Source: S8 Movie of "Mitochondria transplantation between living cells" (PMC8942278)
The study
The authors use FluidFM, a hollow atomic force microscope cantilever with pressure control, to enter single living cultured cells and to extract, inject and transplant organelles, especially mitochondria.

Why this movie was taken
It belongs to a set of calcium controls, checking whether calcium enters from the medium when the probe is in the cell. It shows one living human U2OS cell, the same cell as in S7 Movie (extraction without membrane disruption); here the cell membrane is disrupted with the FluidFM probe. For a related movie the probe was shifted by flicking the optical table; whether that was done here, and exactly when disruption occurs, is not stated. Panels, left to right: mito-R-GECO1, a calcium sensor in the mitochondrial matrix (brighter when calcium rises); su9-BFP, a mitochondrial matrix label; merge, sensor red and matrix label cyan. Magenta arrowheads mark the extraction site. Spinning disk confocal; printed clock 0 to 117.03 s, 250 frames (about 0.47 s apart if evenly spaced). Scale bar 10 µm.

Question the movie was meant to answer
Do mitochondrial calcium signal and mitochondrial shape change when the cell membrane is disrupted, and if so, where and when?

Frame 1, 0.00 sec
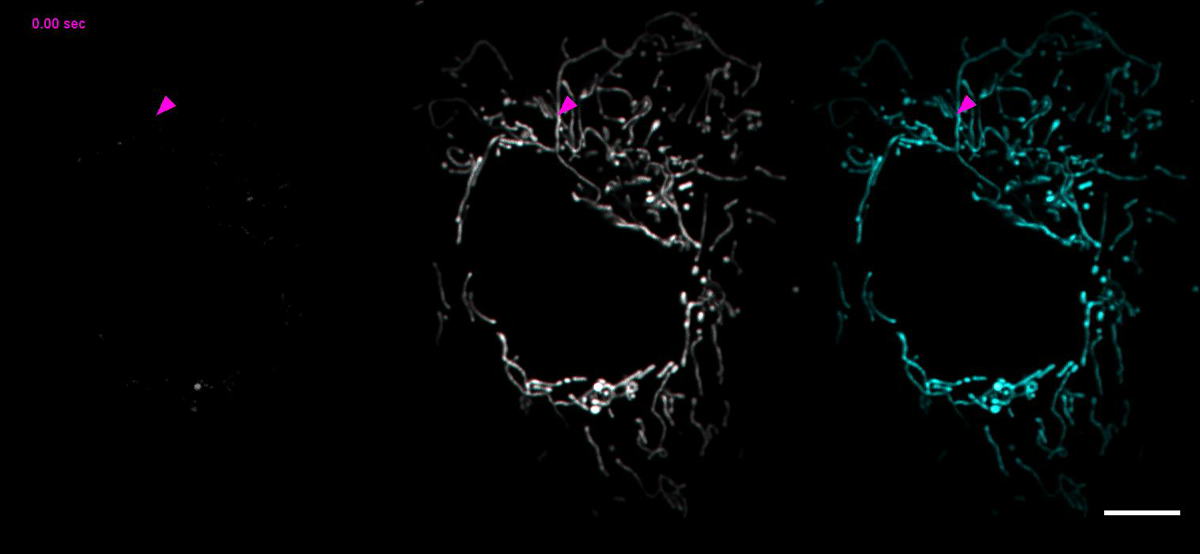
This U2OS cell keeps cytosolic calcium near 100 nM, as is known for resting cells, against roughly millimolar calcium in ordinary culture medium, so its plasma membrane holds back a gradient of about ten-thousandfold. Mitochondria sense any failure of that barrier: their membrane potential pulls calcium into the matrix through the uniporter, whose MICU gatekeepers block uptake until nearby calcium reaches about 0.4–3 µM [PMC7434445]. The experiment asks whether tearing the membrane with the probe lets in enough calcium to load the matrix, and whether the tubules then change shape, for example by fission or swelling.

At present the cell looks calcium-quiet. mito-R-GECO1 is almost dark although su9-BFP shows matrix throughout the cell. The sensor is present: in the preceding movie of this cell, shown with a more sensitive display, resting mito-R-GECO1 traces the whole network, so here only a large rise will be visible. Most mitochondria are thin, long tubules, densely packed around a large mitochondria-free region that is almost certainly the nucleus and reaching out to the periphery. Some short rods, spheres and rings already sit beside the nucleus; one group lies where the preceding extraction pulled on the network and is probably left from it. Later rounding must be judged against this baseline. Tubules at the marked extraction site are still continuous, with no local calcium signal.

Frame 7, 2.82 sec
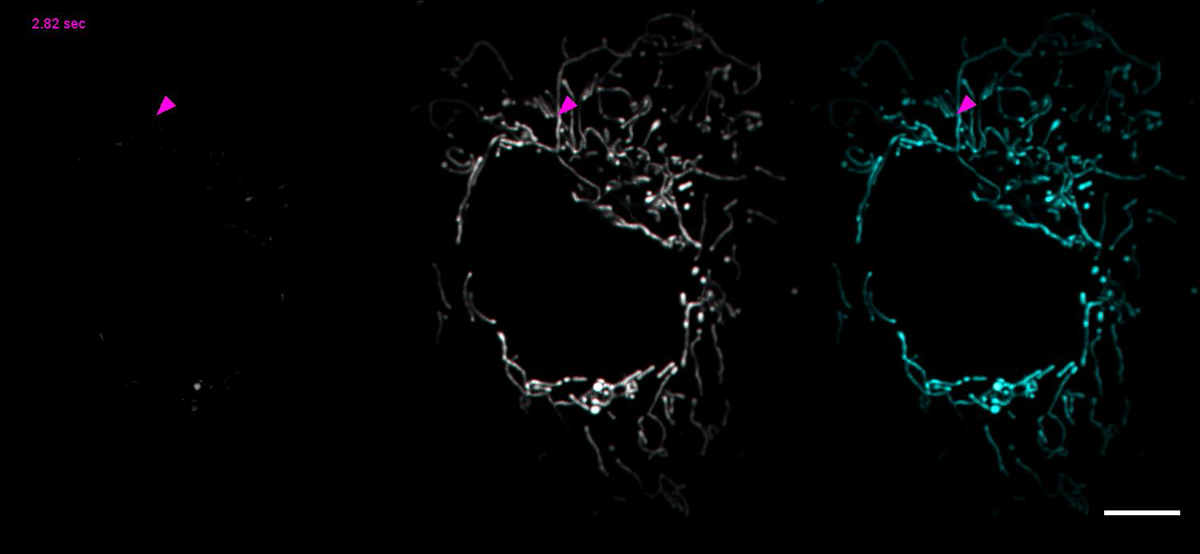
The cell is still holding its calcium barrier, and no mitochondrion has loaded calcium in these first three seconds. mito-R-GECO1 stays nearly dark throughout, including at the extraction site. The same few faint spots persist in place instead of flashing or spreading, which favours a stable difference over brief calcium uptake events. The strongest spot lies in the cluster of rounded mitochondria beside the nucleus, where su9-BFP is also brightest, so it may simply reflect more matrix and sensor there, though steadily raised calcium in a few organelles remains possible.

The network keeps its shape: tubules at the extraction site and around the nucleus remain continuous, with only slight shifts, and no new fission or swelling is apparent. In other wounded cells, calcium entry is usually detectable within seconds, so the membrane has probably not yet been torn open, but the sensor reports only calcium that reaches the matrix and would miss a small cytosolic leak.

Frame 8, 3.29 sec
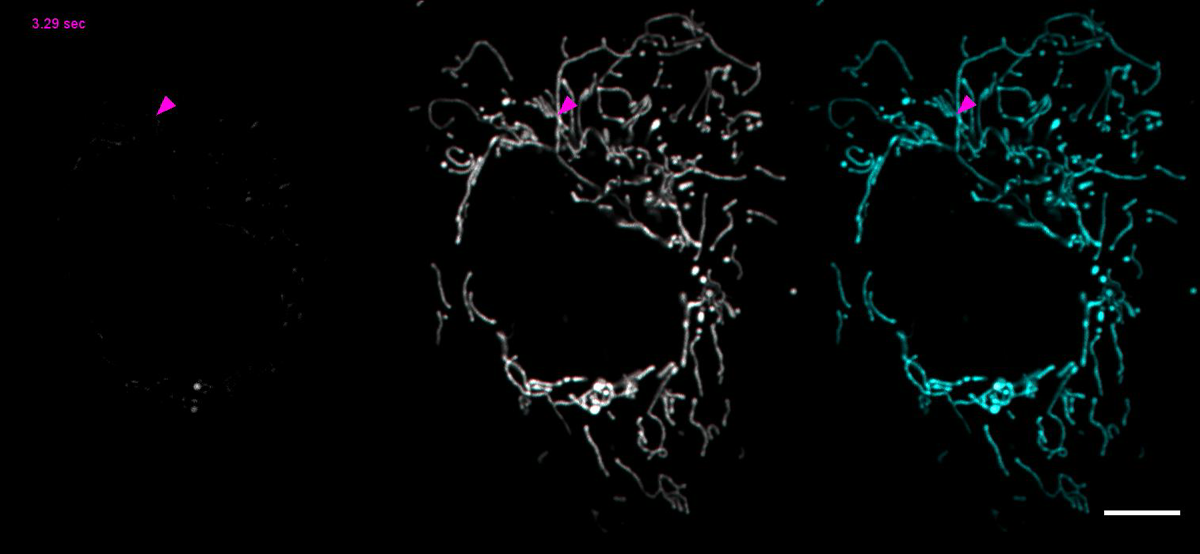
The mitochondria have not yet loaded calcium to any clear degree; what changes is the height at which the cell is sampled. In under half a second su9-BFP roughly doubles in thin peripheral tubules, while around the nucleus some stretches blur or drop out and others appear, and the rounded cluster beside the nucleus now looks more like a ring of spheres. Growth, fission and swelling are too slow to remodel so many mitochondria at once, and the tubules do not shift sideways anywhere, not even at the extraction site. The optical section has therefore most likely dropped toward the flat periphery, and the gaps along the nuclear border should not be read as fission. A refocus explains this as well as a knock from the probe.

mito-R-GECO1 shows a few more faint specks, scattered around the nucleus and toward the periphery, without clear concentration at the extraction site. The same focus change would produce them, so they are not evidence of calcium entry; only a sustained, spreading rise that su9-BFP does not share would be.

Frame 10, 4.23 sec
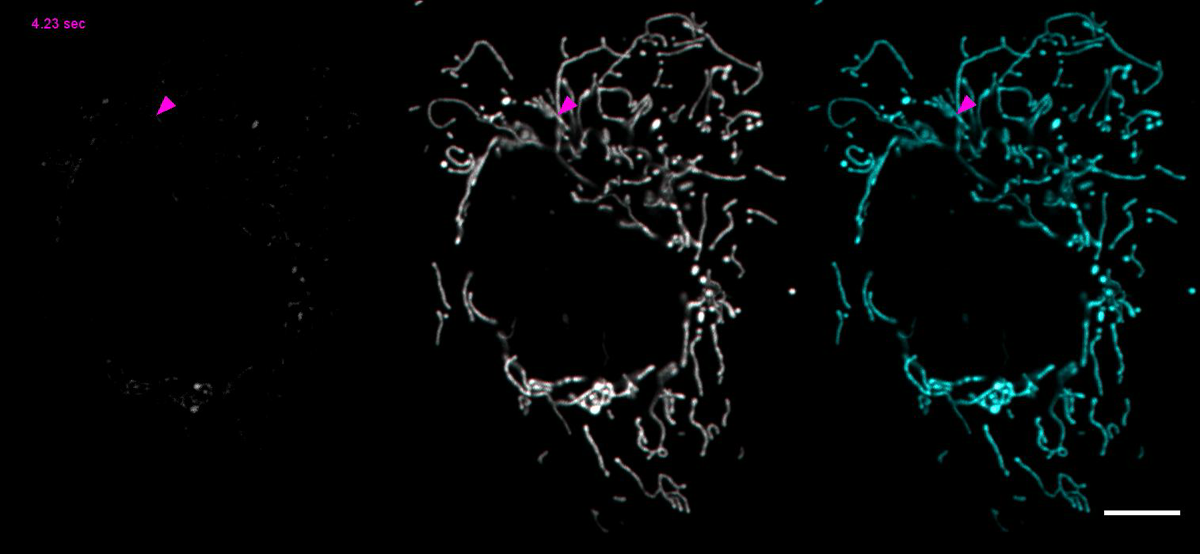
The mitochondria still show no convincing calcium uptake. Over just under a second, mito-R-GECO1 specks become more numerous and a little brighter around the nucleus and out toward the periphery, including the cluster of rounded mitochondria, with no bright focus at the extraction site. su9-BFP brightens over the same moments, by about a quarter to a half in peripheral tubules, while tubules along the nuclear border near the extraction site blur. Both signals therefore change as the cell settles at a new height in the optical section, and the extra specks probably belong to the brightest resting mitochondria coming into view.

A cell-wide rise with no source at the wound would also be an odd signature of a torn membrane, which should load the nearest mitochondria first. A very small rise everywhere cannot be excluded, because mito-R-GECO1 sits close to the bottom of its displayed range. Tubules that stay in focus keep their length and thickness, so there is no fission or swelling either.

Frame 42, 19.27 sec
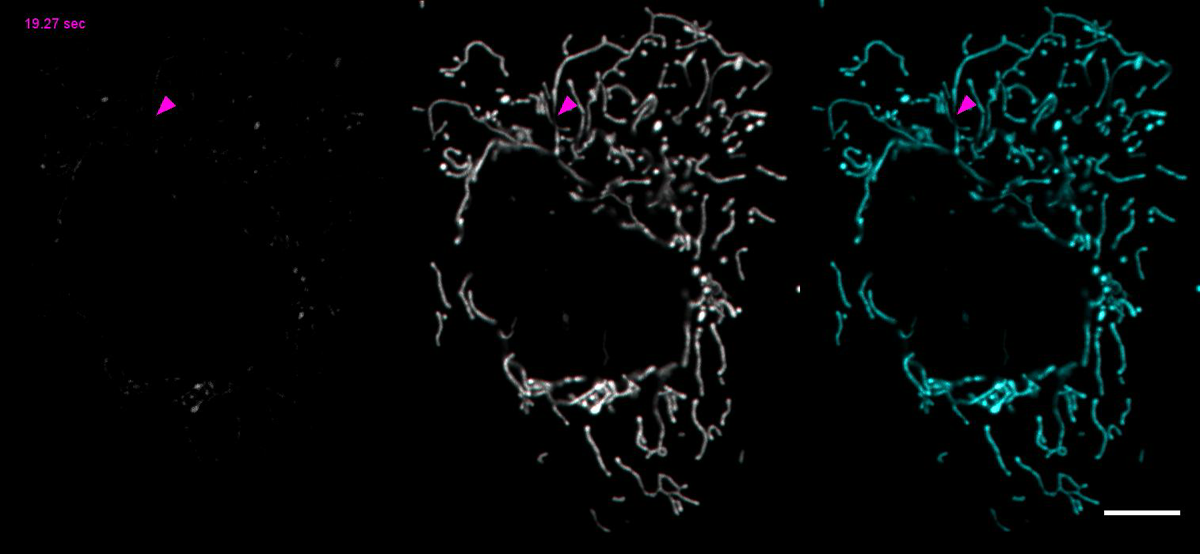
The probe now presses into the cell, and the mitochondria around it are pushed aside without loading calcium. Until about 14 seconds the network drifts only slowly. Then, within half a second, at 14.57 sec, mitochondria on both flanks of the extraction site move apart, away from it, by roughly 0.3–0.5 µm; the movement falls off with distance and is below about 0.1 µm some 20 µm away, and the opposite end of the cell does not move. A displacement that points outward on both sides fits a tip wedged or pushed in better than one that pulls. The arrangement persists to 19.27 sec.

The long tubule running past the site toward the nucleus now looks thinned or interrupted, with beads below. The gap could be stretching, breakage or tilt out of the section, and without a calcium rise it suggests mechanical strain rather than calcium-driven fission.

mito-R-GECO1 stays at the same faint, scattered specks throughout, with no spread and no focus at the site. Either the membrane still holds around the tip, or any leak is too small, or too quickly buffered and pumped out, to engage the uniporter.

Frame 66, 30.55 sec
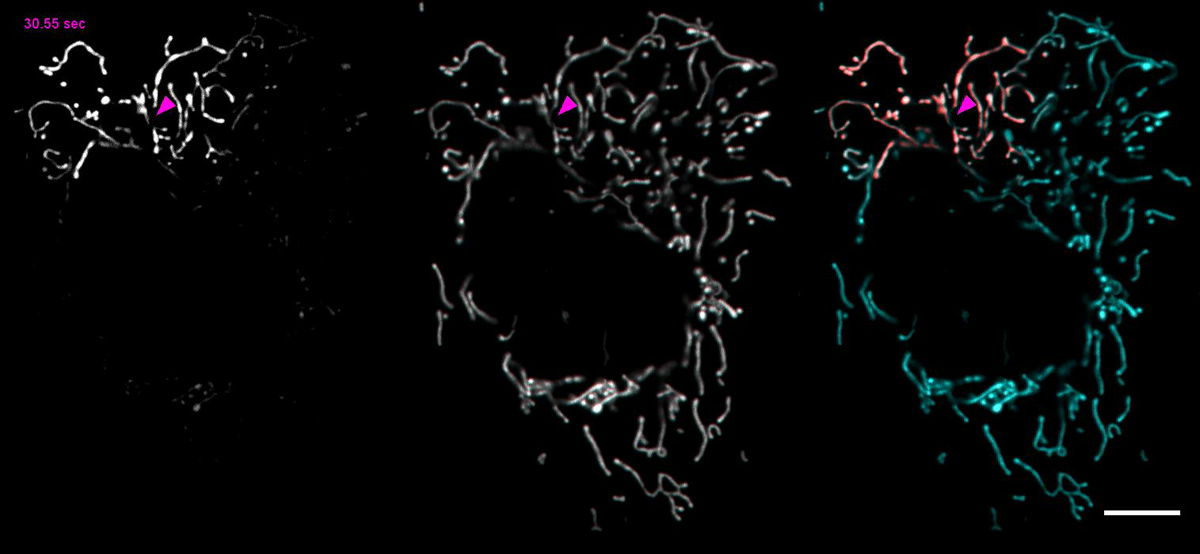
The plasma membrane has probably now been torn, and calcium from the medium is loading mitochondria outward from the wound. mito-R-GECO1 begins to rise at 23.97 sec in the long tubule at the extraction site, some nine seconds after the probe pushed the network apart; strands there are bright by 24.91 sec. By 30.55 sec half of the loaded mitochondria lie within about 8 µm and the furthest are about 18 µm away, while the far side of the cell stays quiet. This early front covers only about 2–3 µm/s, which suits influx slowed by buffering and mitochondrial uptake better than a fast regenerative wave, though ER release may add calcium.

The first long tubule behaves differently. It lights up in a gradient that reaches about 12 µm from the wound by 26.3 sec, roughly 7 µm/s, whereas most separate mitochondria at that distance load only at about 30–32 sec. Calcium therefore probably also travels inside its continuous matrix. The pieces on both sides of its earlier gap load, so both retain matrix and probably membrane potential.

su9-BFP shows loaded mitochondria still largely tubular: uptake precedes any shape change.

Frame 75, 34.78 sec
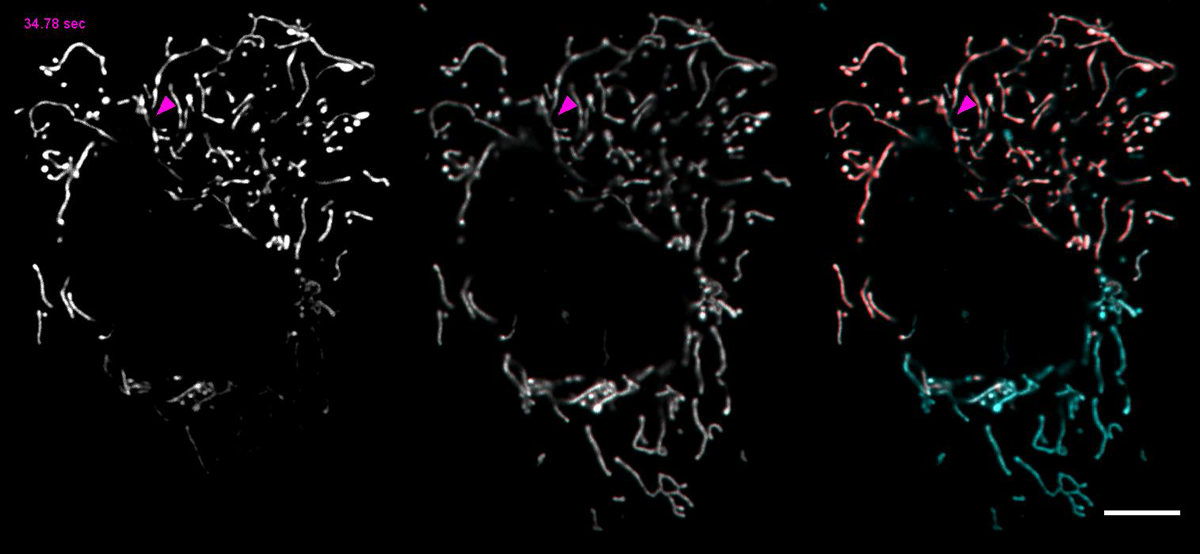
Calcium is now sweeping across the cell on both sides of the nucleus. mito-R-GECO1 rises first near the wound, then along the edge beyond it by about 32–33 sec. By 34.78 sec, mitochondria roughly 28–31 µm from the wound are loaded, while the rounded cluster beside the nucleus and the far perinuclear mitochondria only begin to brighten. Separate short mitochondria load roughly in order of distance, so the signal mainly travels through the cytosol, with a typical mitochondrion filling within about two seconds, as cooperative opening of the MICU-gated uniporter would allow.

The front speeds up as it leaves the wound, from about 2–3 µm/s over the first 15 µm to about 5 µm/s over the next 15 µm. Simple diffusion from a fixed leak would slow down instead. ER calcium release may relay the signal, but a widening tear that lets in more calcium, or buffers that fill up, could also accelerate it.

su9-BFP shows no clear new fission or swelling, but dims by about a tenth to a fifth among the first mitochondria to load, while those not yet loaded hardly dim. Tubules along the nuclear border blur at the same time, so a height change near the wound is the simplest reason, though a matrix change is possible. Shape still lags calcium.

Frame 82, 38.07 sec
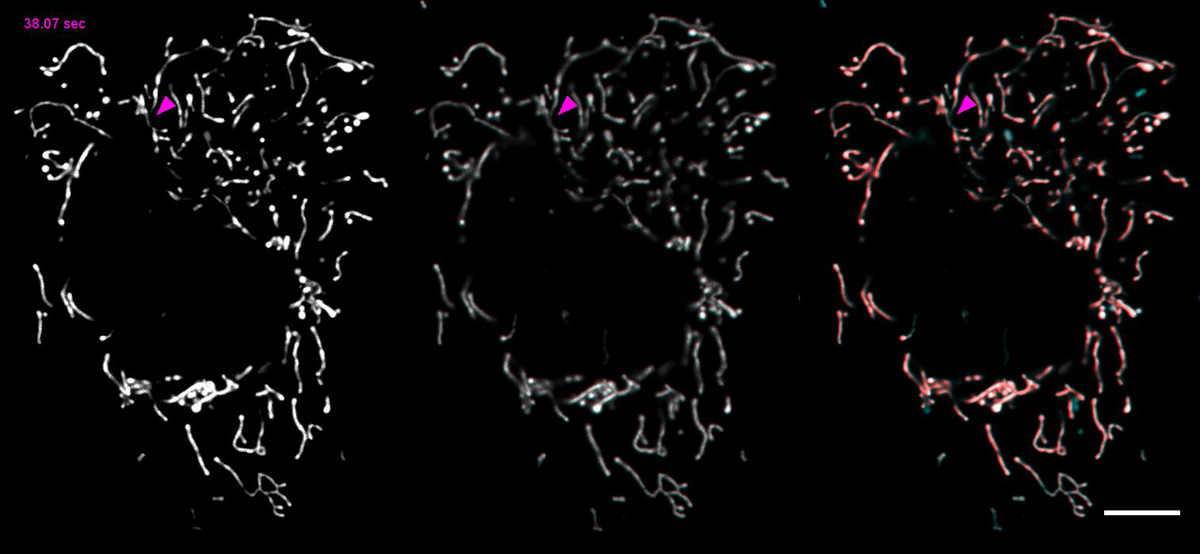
The calcium rise has now reached essentially the whole cell, and nearly every mitochondrion in focus holds a loaded matrix. The last to respond are the branched tubules at the far tip, about 50 µm from the wound: mito-R-GECO1 first appears there at about 36.7 sec and is clear by 38 sec. That is some 13 seconds after the first loading. Beyond about 30 µm the front runs at roughly 8 µm/s, faster than nearer the wound, so whatever carries it gains strength rather than fading.

The front does not follow distance alone. A far tubule beyond the nucleus, about 45 µm from the wound, loads by 35.72 sec, before tubules beside the rounded cluster that lie closer to the wound. Crowded mitochondria on that side may soak up calcium and delay it, or calcium may cross through or around the nucleus more freely. ER relay remains possible but unproven.

Such uptake implies these mitochondria still had membrane potential. At the far tip su9-BFP keeps its brightness as the matrix loads, so loading by itself does not dim the matrix label, and the tubules keep their length and branching: shape still lags calcium.

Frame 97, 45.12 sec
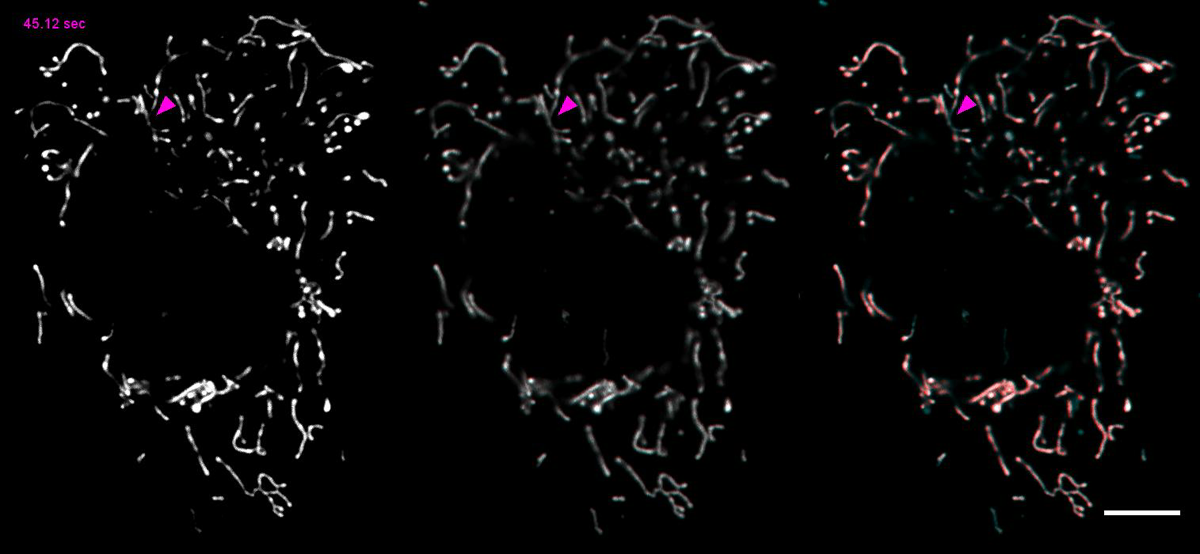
The cell's calcium surge has passed its peak in the mitochondria that loaded first. Around the extraction site and in the crowded network beside it, mito-R-GECO1 fades between 38 and 45 sec, and the long curved tubule leading away from the wound weakens along its length. Part of this is height: su9-BFP fades as well, mostly near the nucleus. But relative to su9-BFP the sensor still falls by roughly 15–20% on the wounded side, against 5% or less beyond the nucleus, so matrix calcium is probably easing where it rose first. Local calcium may be falling as the tear reseals, letting the matrix export calcium through its sodium–calcium exchanger; alternatively, overloaded mitochondria may be depolarising and leaking calcium. Matrix acidification could also dim the sensor.

Shape has changed little. The branched tubules at the far tip keep an even outline in su9-BFP, and the dim stretches in tubules flanking the nucleus look blurred, as expected where a tubule leaves the section. A few swellings show in the long tubule at the extraction site and may be the first sign of pearling; clear fission is not visible.

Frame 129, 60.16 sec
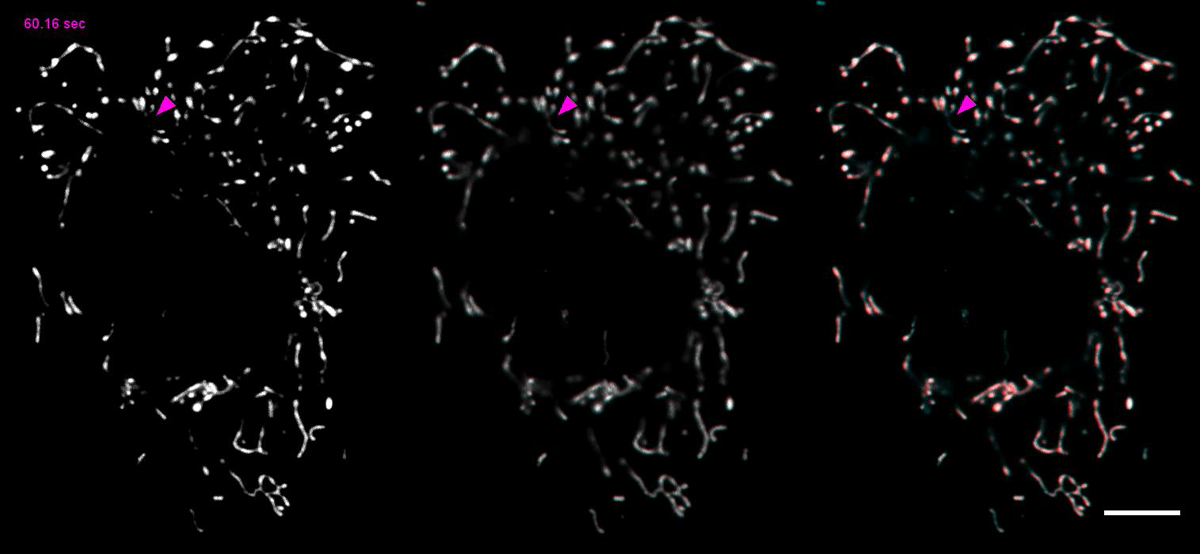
The mitochondria on the wounded side are now changing shape, roughly 25–30 seconds after the first of them loaded calcium. The long tubule at the extraction site gathers into distinct swellings by about 50 sec; by about 55 sec tubules around it have drawn up into rows of short, thick beads, and by 60 sec the long tubules along the nearby cell edge also carry swellings. su9-BFP shows the same beads, so matrix is really being redistributed, with no jolt that would explain it. Faint matrix still links some beads, favouring pearling over completed fission; some near the wound may have separated. Ion and water entry that raises membrane tension is one likely cause: in other cells calcium influx can trigger pearling without the usual fission machinery [PMC13627768]. Calcium-driven inner-membrane constriction or Drp1–actin constriction could also contribute.

Proximity is not the whole rule: a curved tubule near the wound stays largely smooth. The branched far-tip tubules also keep their form. mito-R-GECO1 keeps declining gradually but remains well above baseline, so the matrix probably still holds calcium, though brightness in beads partly reflects their thickness.

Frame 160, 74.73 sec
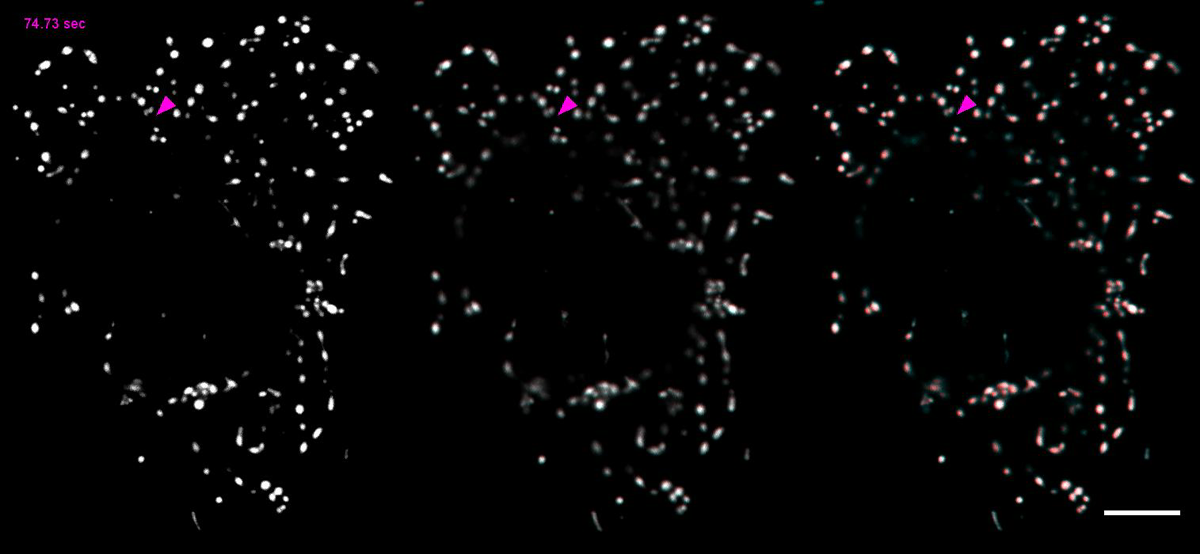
The mitochondrial network has now collapsed into beads across almost the whole cell, and the order loosely echoes the calcium wave. The edge tubules on the wounded side bead by about 62–65 sec, followed by the curved tubule I described as smooth. The far-tip and far perinuclear tubules stay largely tubular until about 65 sec, then break up by 68–70 sec. Among tubules that stay in focus, the gaps between beads open about 32 seconds after each tubule's own calcium loading, with most falling between 26 and 38 seconds wherever they lie. This suggests a slow process started by calcium, or by the tear itself, rather than strain spreading from the probe; neighbours differ by several seconds, so each tubule's own make-up matters too. The far tip was therefore late, not spared.

Beads remain strung along the former tubule paths, so tubules are constricting in place. Most visible links have gone in su9-BFP, but matrix-free bridges could remain, so fission is likely but unproven. A few thin strands beside the nucleus and at the far tip, weak in mito-R-GECO1, keep their form; low sensor, calcium already lost or poor focus could explain the weak signal. Beads still hold a strong sensor signal, so wholesale matrix rupture is unlikely.

